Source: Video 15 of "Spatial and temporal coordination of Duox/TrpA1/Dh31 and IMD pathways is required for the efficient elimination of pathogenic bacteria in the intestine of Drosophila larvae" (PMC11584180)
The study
The authors feed Drosophila larvae food containing fluorescent bacteria and film the living, translucent animals to follow the bacteria in the gut. They compare bacterial species and host mutants, including mutants of the IMD immune pathway, which controls production of antimicrobial peptides.

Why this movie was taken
It is one of a set on IMD pathway mutants. A single third-instar (L3) larva mutant for Relish (Rel E20), the NF-kB transcription factor of this pathway, was fed for 1 h with yeast mixed with GFP-producing Bacillus thuringiensis (Bt, an opportunistic Gram-positive bacterium; strain without Cry toxins). It was then put on a glass slide in a wet chamber without food and filmed whole with a macroscope. Green is the GFP channel; the bacteria carry the GFP. One panel; no label marks which end is anterior. The red clock runs from 0 to about 12 h. The paper states one image every 5 min; the file has more frames than that implies, so some may be repeated or interpolated. No scale bar.

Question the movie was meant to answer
Where is the bacterial fluorescence in this mutant larva, and how do the fluorescence and the larva's movement change over 12 h?

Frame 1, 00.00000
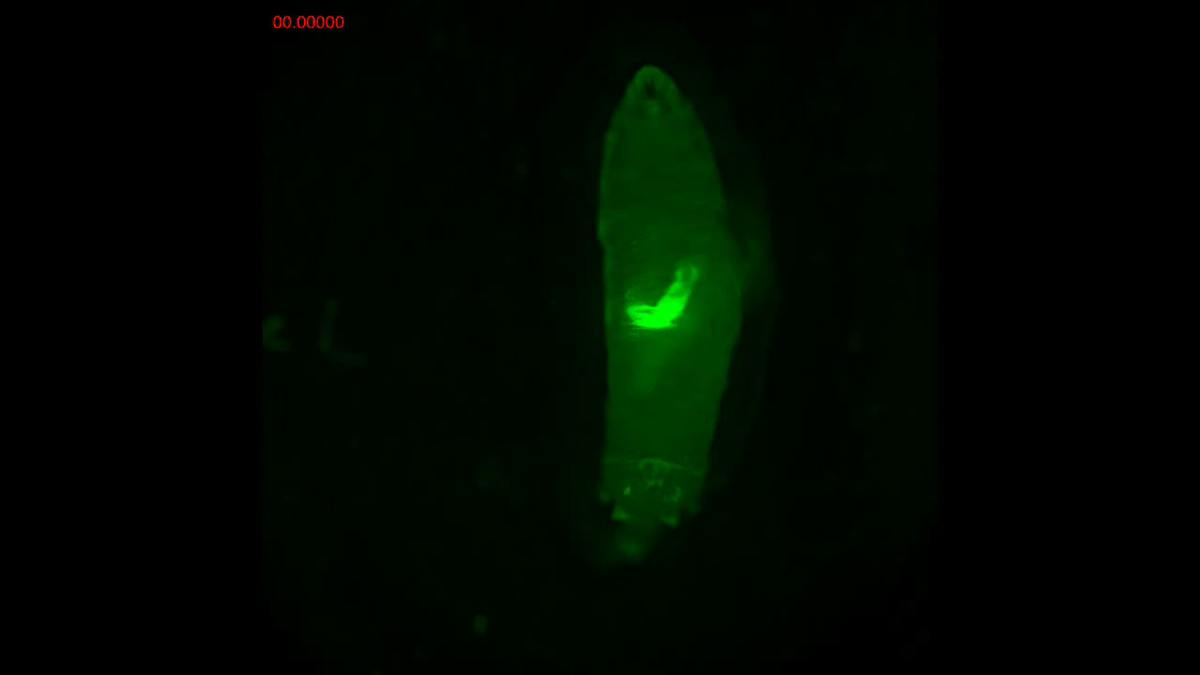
The gut of a Drosophila larva is a muscular tube whose foregut, midgut and hindgut carry food from mouth to anus. In the midgut, an enterocyte layer lined by the chitinous peritrophic matrix keeps microbes off the epithelium, while peristalsis, an acidic middle region, reactive oxygen species and antimicrobial peptides limit them. From other work, Bacillus sheds DAP-type peptidoglycan, which PGRP receptors sense to activate the IMD pathway and Relish, switching on peptide genes. This larva lacks Relish, so the movie probes whether it can still confine and kill ingested Bt, and whether it survives, without that arm.

After 1 h of feeding, the GFP-producing Bt form one dense, bent mass near mid-body. The tapered end carries the dark mouth hooks and the blunt opposite end the spiracle-bearing tail, so the head end is clear. The mass most likely fills the end of the anterior midgut: in other larvae the junction with the acidic midgut lies at a U-shaped bend visible through the cuticle, where a valve-like narrowing limits passage (PMC2933646). Toward the tail only a faint elongated glow continues, perhaps a few bacteria, food or a deeper gut loop. The weak glow of the whole body is probably cuticle and tissue autofluorescence, so nothing here shows bacteria outside the gut. One frame cannot show whether the mass is held in place or in transit.

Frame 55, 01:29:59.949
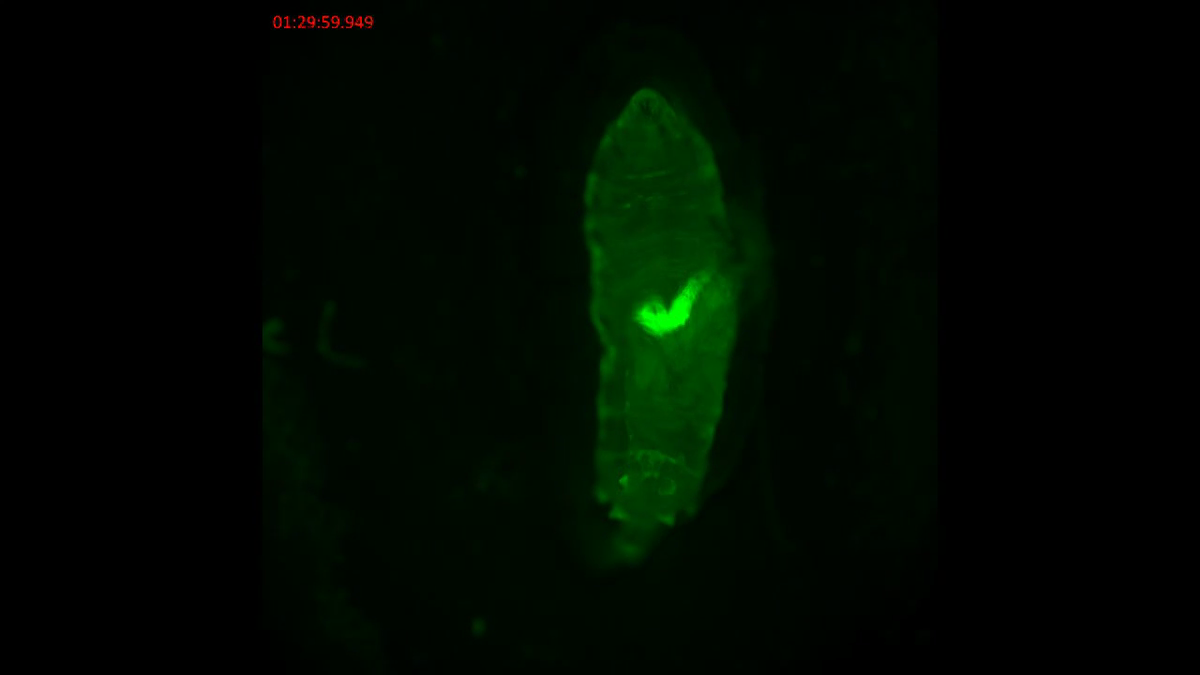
The larva's gut is holding the Bt in place. Over 90 min the GFP-bacteria stay as one dense mass at the same body level, with no bright plug moving toward either end. In the study's control larva Bt is held in the same anterior region, so retention does not need Relish-dependent peptides. Visceral muscle is a good candidate: in the study's TrpA1 and Dh31 mutants another ingested bacterium, Ecc, is not blocked, and Dh31-expressing gut cells drive peristalsis at the valve-like midgut junction (PMC2933646).

One arm of the mass changes from a flat, streaked end into a hook, giving a compact V. The streaks are probably gut movement during each exposure, so their fading suggests that this movement subsides while the loop bends. The saturated signal cannot tell survival from killing or growth.

The larva does not crawl away but is alive at first. Its head draws back mostly in the first 20 min, re-extends slightly at 25 min and then retracts slowly, while the front widens and the cuticle folds. Small posture shifts between images continue until about 85 min. Body-wall muscle contraction explains the early part; slow shortening could also reflect lost muscle tone or water.

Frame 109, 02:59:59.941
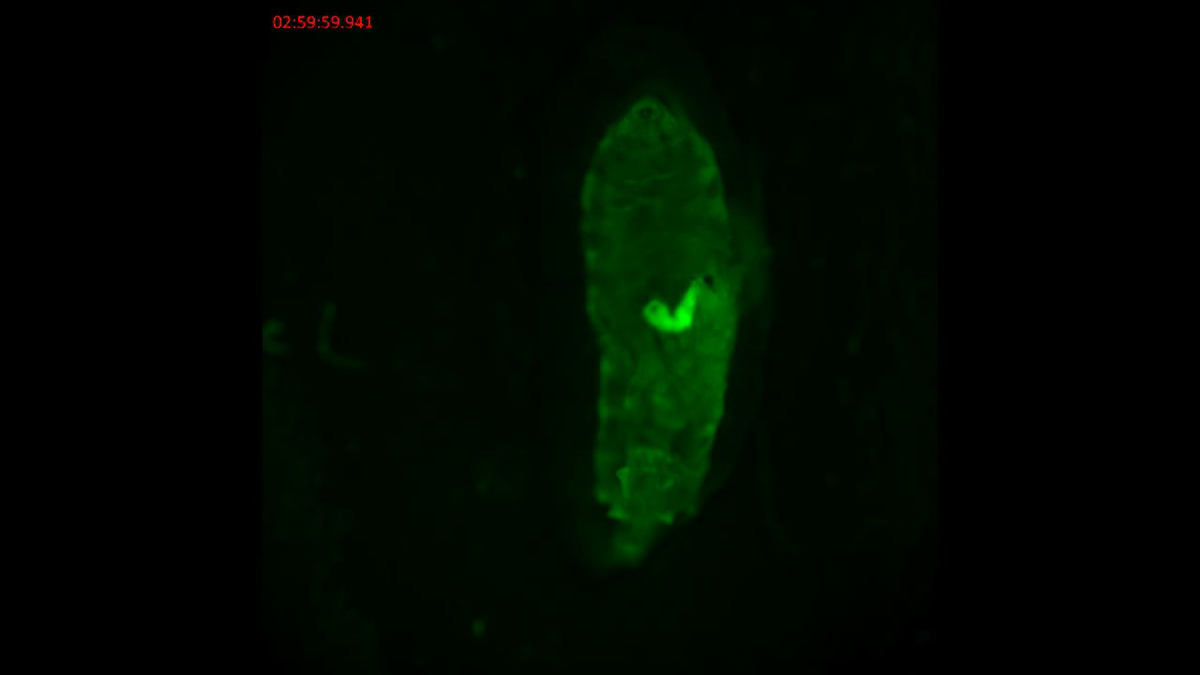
The trapped Bt are losing signal in place, and the larva has gone still. The mass stays at the same body level at 3 h, with no bright plug leaving at either end, but the area it fills brightly shrinks by more than a third and little of it remains saturated. Squeezing the same bacteria into a narrower gut would concentrate their signal, so tightening alone cannot explain this. Bacterial killing, GFP loss or slow escape of bacteria is more likely, and nothing here suggests net growth. The remaining GFP-bacteria outline a narrow V with a small hook. The flank tissue behind it brightens slightly while the front half dims, too weakly to show that bacteria have escaped.

Beside the tip of the other arm, a small dark spot emerges at about 2 h to 2 h 15 min and deepens. It might be a gas bubble, melanin deposition or a fold; fluorescence alone cannot decide.

No posture shift appears between images in this interval; the head end only creeps back and the rear half becomes mottled, perhaps as fat body and gut loops press against the cuticle. The study's control larva fed Bt keeps moving at these times, so this larva is probably paralysed, moribund or dead, although images 5 min apart could miss brief twitches or a heartbeat.

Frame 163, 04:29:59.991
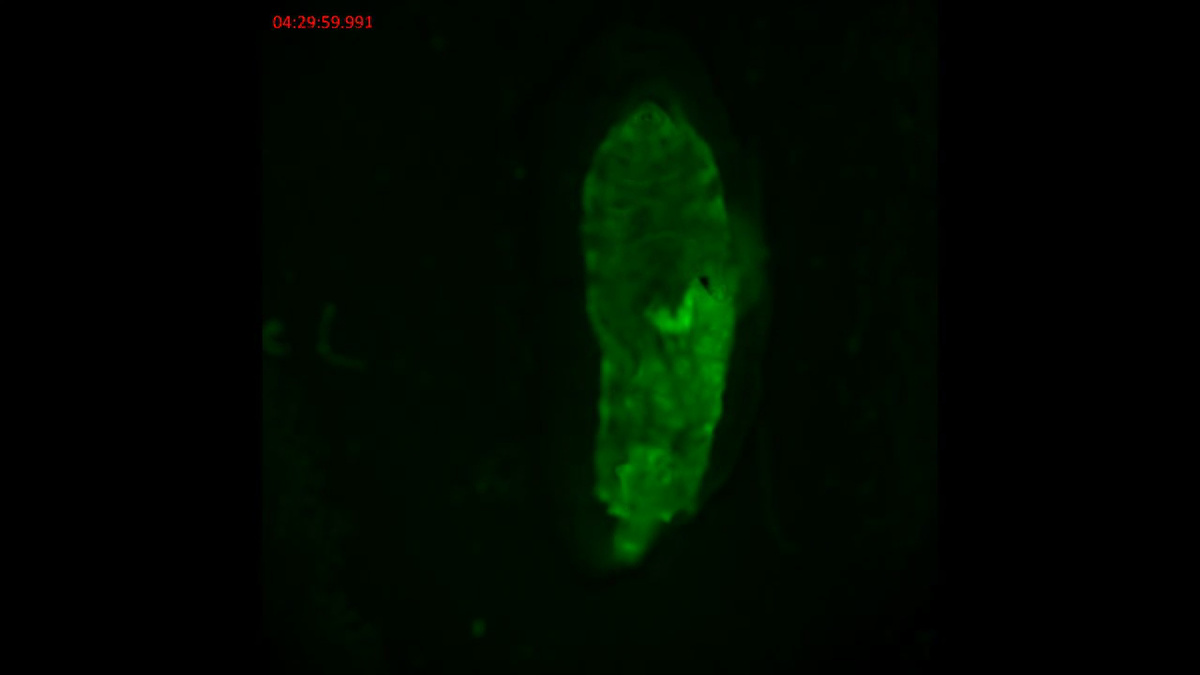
The larva's rear half is changing state: its diffuse fluorescence rises gradually, clearly by about 3 h 45 min and most strongly toward 4 h 30 min. Meanwhile the Bt mass dims further and its curled arm loses its sharp outline without moving along the gut. Fluorescent material well away from the body stays constant, so the rise is real.

Leakage is one explanation: dying Bt could release GFP, or live Bt could cross a failing gut wall and multiply in the hemolymph, where a Relish mutant cannot make IMD-dependent peptides. But the glow is patchy, outlining rounded areas like fat body or gut loops, and no stream connects it to the mass. The tail brightens most in proportion, and in the study's control larva the tail also brightens while Bt disappears, so part of this rise is probably tissue autofluorescence or unrelated to bacteria. Dimming alone does not separate the genotypes either, because the control's Bt mass is also fading by 4 to 5 h. Confinement, which earlier looked secure, is now uncertain.

The dark spot enlarges into a sharp-edged wedge, so a bubble or fold pocket seems likelier than melanin. The body barely shortens and its posture does not shift; the stillness began well before this rise.

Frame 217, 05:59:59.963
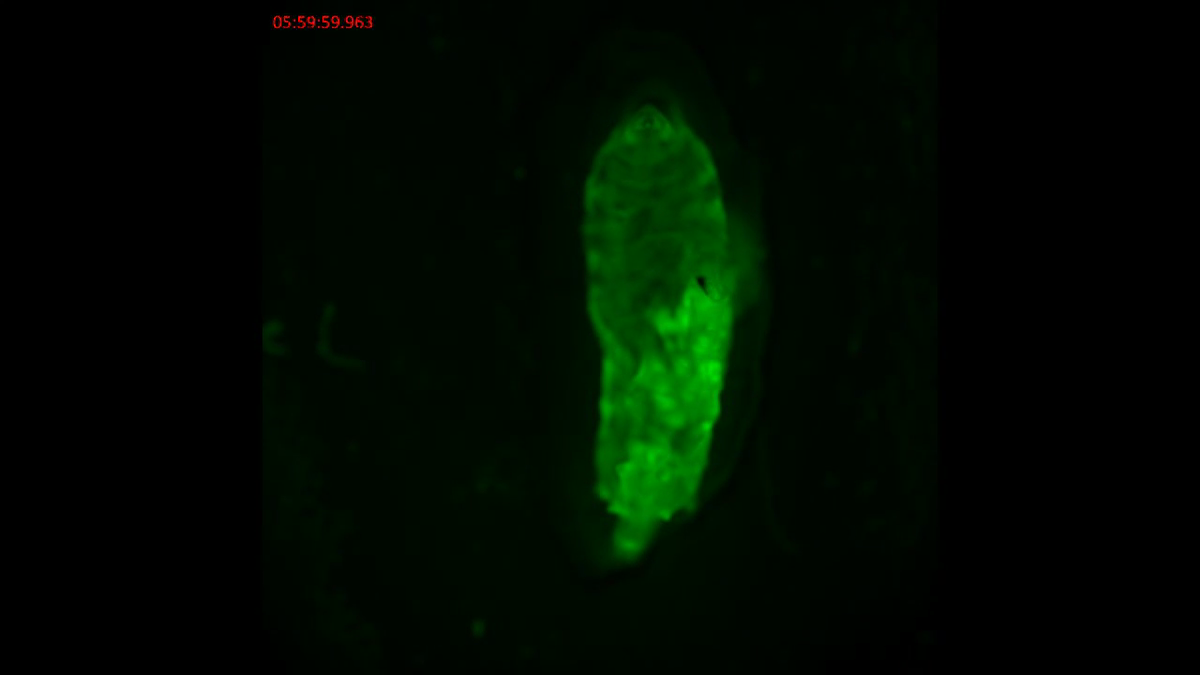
The larva's rear half keeps gaining fluorescence, gradually rather than in a burst, across the flank just behind the Bt mass, the mid-rear tissue and the tail, which rise by about 40 to 70%. The mass stays in place, but its V now blends into equally bright surroundings. GFP leaking from dying Bt would mostly spread a fixed supply. The body's measured gain since 3 h is now roughly nine times what the mass lost, so bacterial multiplication, or strong tissue autofluorescence, is more likely, although the early clipped signal and dense packing could have hidden some reserve. Without Relish, IMD-dependent peptides could not check such growth.

The patches brighten where they are, with no visible advancing front, and tissue ahead of the mass brightens less. Freely circulating hemolymph should carry bacteria forward too, so either circulation has stopped or the signal lies within gut loops or fat body. Autofluorescence of dying tissue remains possible, but would have to be regional.

The body shows no posture shift, strengthening the case for a moribund or dead larva. The dark wedge persists, slightly longer.

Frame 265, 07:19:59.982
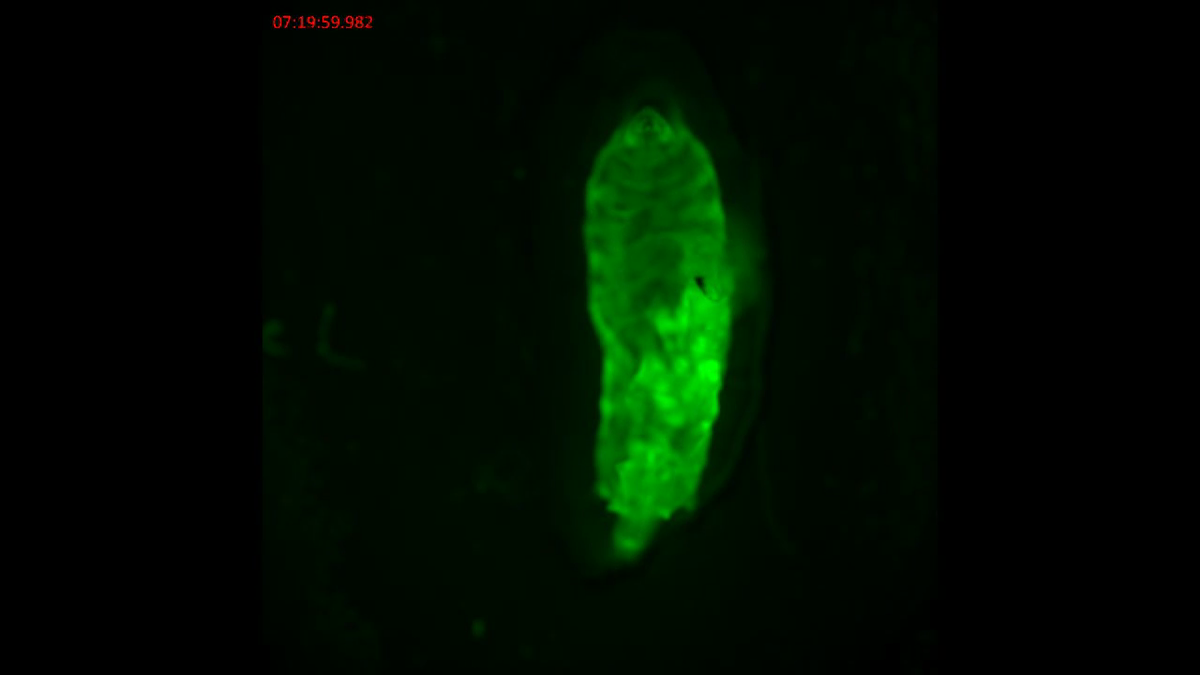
The larva's interior keeps gaining fluorescence, and the rise now reaches tissue ahead of the original Bt mass. The flank just ahead of the dark wedge gains fastest, by about 60%, and the opposite side of mid-body by nearly half; the already bright flank behind the wedge gains about a quarter and the tail less. Ahead of the wedge the brighter tissue increasingly outlines a rounded, darker area, as if fluorescent fluid or bacteria surrounded an organ that excludes them. This makes spread through the body cavity somewhat more plausible than signal confined to gut loops, although scattered light or tissue autofluorescence could contribute.

If Bt is multiplying without Relish-dependent peptides, its net growth is probably restricted: in rich medium Bt can double in well under an hour, yet the glow nowhere doubles in 80 min. Limited oxygen could slow both growth and GFP maturation.

The body outline, folds and wedge stay fixed, with no visible crawling or contraction. Any spread is therefore probably diffusion, bacterial swimming or local growth in a dead or moribund larva.

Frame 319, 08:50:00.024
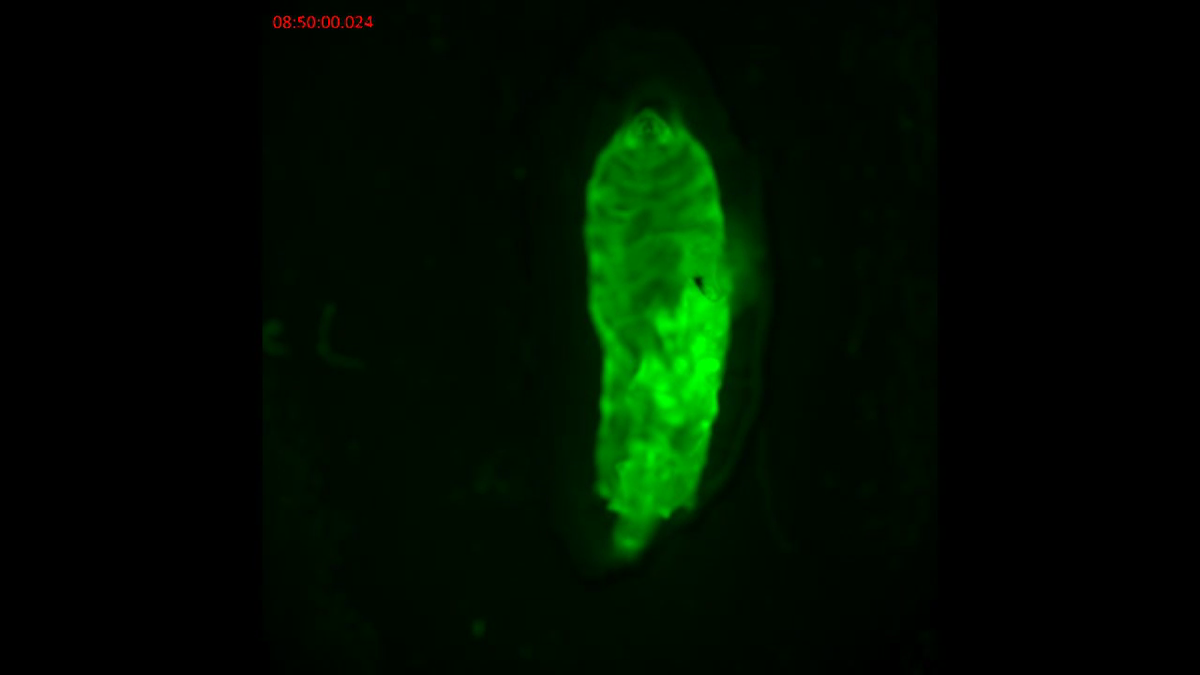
The dead or moribund larva's interior is still filling slowly with fluorescence, now mostly in its front half. The tissue ahead of the original Bt mass brightens gradually and broadly toward the presumed head, with no sharp front, while the rounded organ near the wedge stays comparatively dark. The flank behind the wedge also brightens, its separate patches merging, whereas the tail hardly changes.

Because the flank does not dim as the front half gains, simple redistribution of a fixed GFP pool looks less likely, although saturation could hide some loss. Continued Bt growth, unchecked by Relish-dependent peptides, plus spread through still hemolymph fits better. Free GFP could diffuse about a millimetre in a few hours, and Bt can also swim, so circulation is not required. The steady tail could mean local growth has run out of oxygen or nutrients. Light scattered from the flank or dying-tissue autofluorescence could still contribute.

Body outline, folds and wedge remain fixed, with no visible contraction.

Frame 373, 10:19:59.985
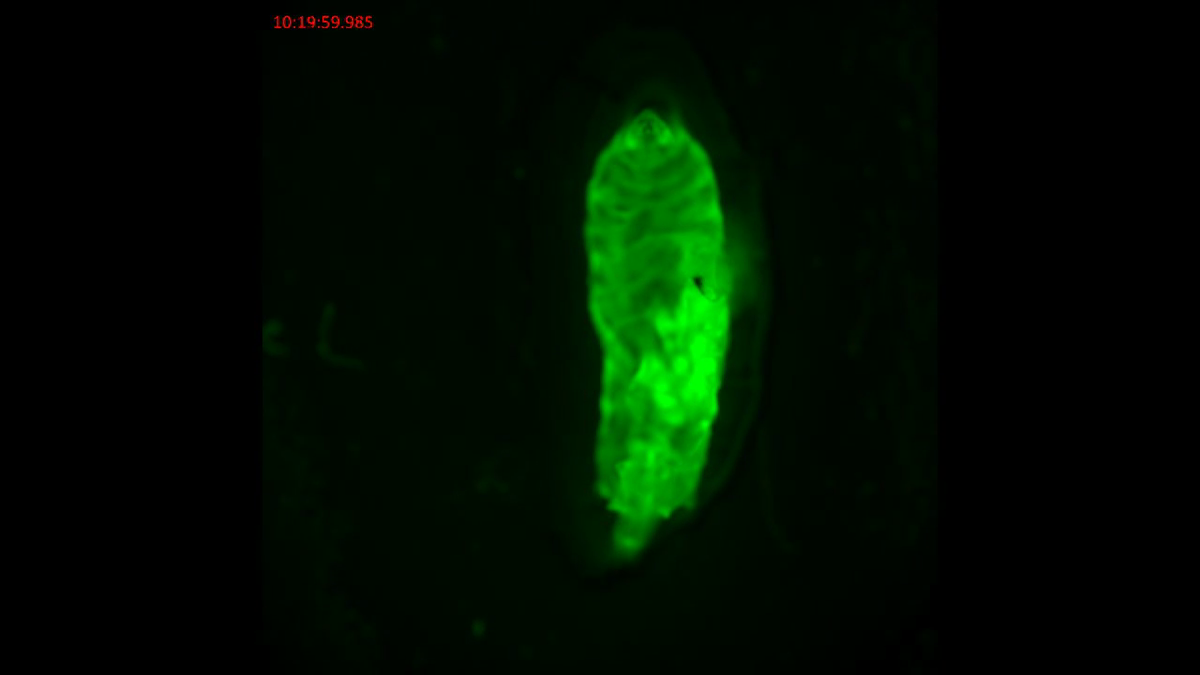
The fluorescence inside the dead or moribund larva is approaching a plateau. The flank behind the wedge still gains slowly, its last separate bright patches fusing into one saturated strip along the body wall. The front half brightens only slightly, and the tail hardly changes.

If Bt multiplied in the body cavity, its net growth now appears to be slowing even though Relish-dependent peptides are absent. Nutrients or oxygen running out are likelier brakes than host defence. From other work, starved Bt in insect cadavers can stop dividing and sporulate, but that cannot be seen here. Low oxygen would also limit GFP maturation, and stable GFP can outlast the cells that made it, so a steady signal does not prove living bacteria. Saturation may hide further growth in the flank.

The rounded organ ahead of the wedge remains darker and keeps its border, so the tissues show no gross liquefaction. The body outline and folds stay fixed, consistent with death.

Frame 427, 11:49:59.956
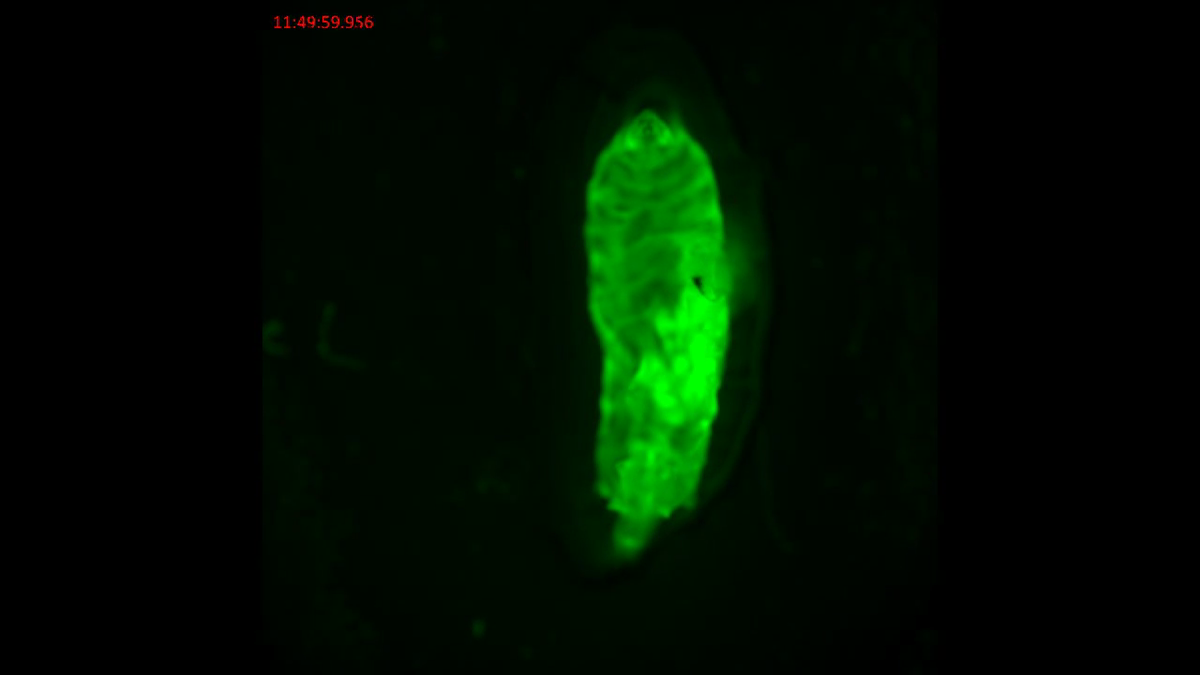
The fluorescence inside the dead or moribund larva has essentially reached its plateau. Over these 90 min, the flank behind the wedge brightens by about 2% and the tissue toward the head by about 6%, and the bright strip, darker rounded organ and tail patch keep their borders. The front half and tail are not saturated, so the levelling there is real; only the flank could hide further gain. If Bt filled the body cavity, its net growth or GFP production has probably nearly stopped, most likely because oxygen or nutrients are exhausted. Stable GFP would keep the signal high even if many bacteria were dying or sporulating.

The body still shows no movement. Across the 12 h, the gut first held Bt as a compact mass, the last posture shift came at about 85 min, and widespread fluorescence appeared only from about 3 h 45 min. Visible spread therefore followed immobility, although sparse earlier invasion could have gone unseen. In the study's control larva the Bt mass vanishes by about 6 h, the animal keeps moving and no bright body-wide signal develops. The contrast fits surviving Bt invading a dying Relish mutant, but these are single animals, and bacterial counts and replicates would be needed to show it.

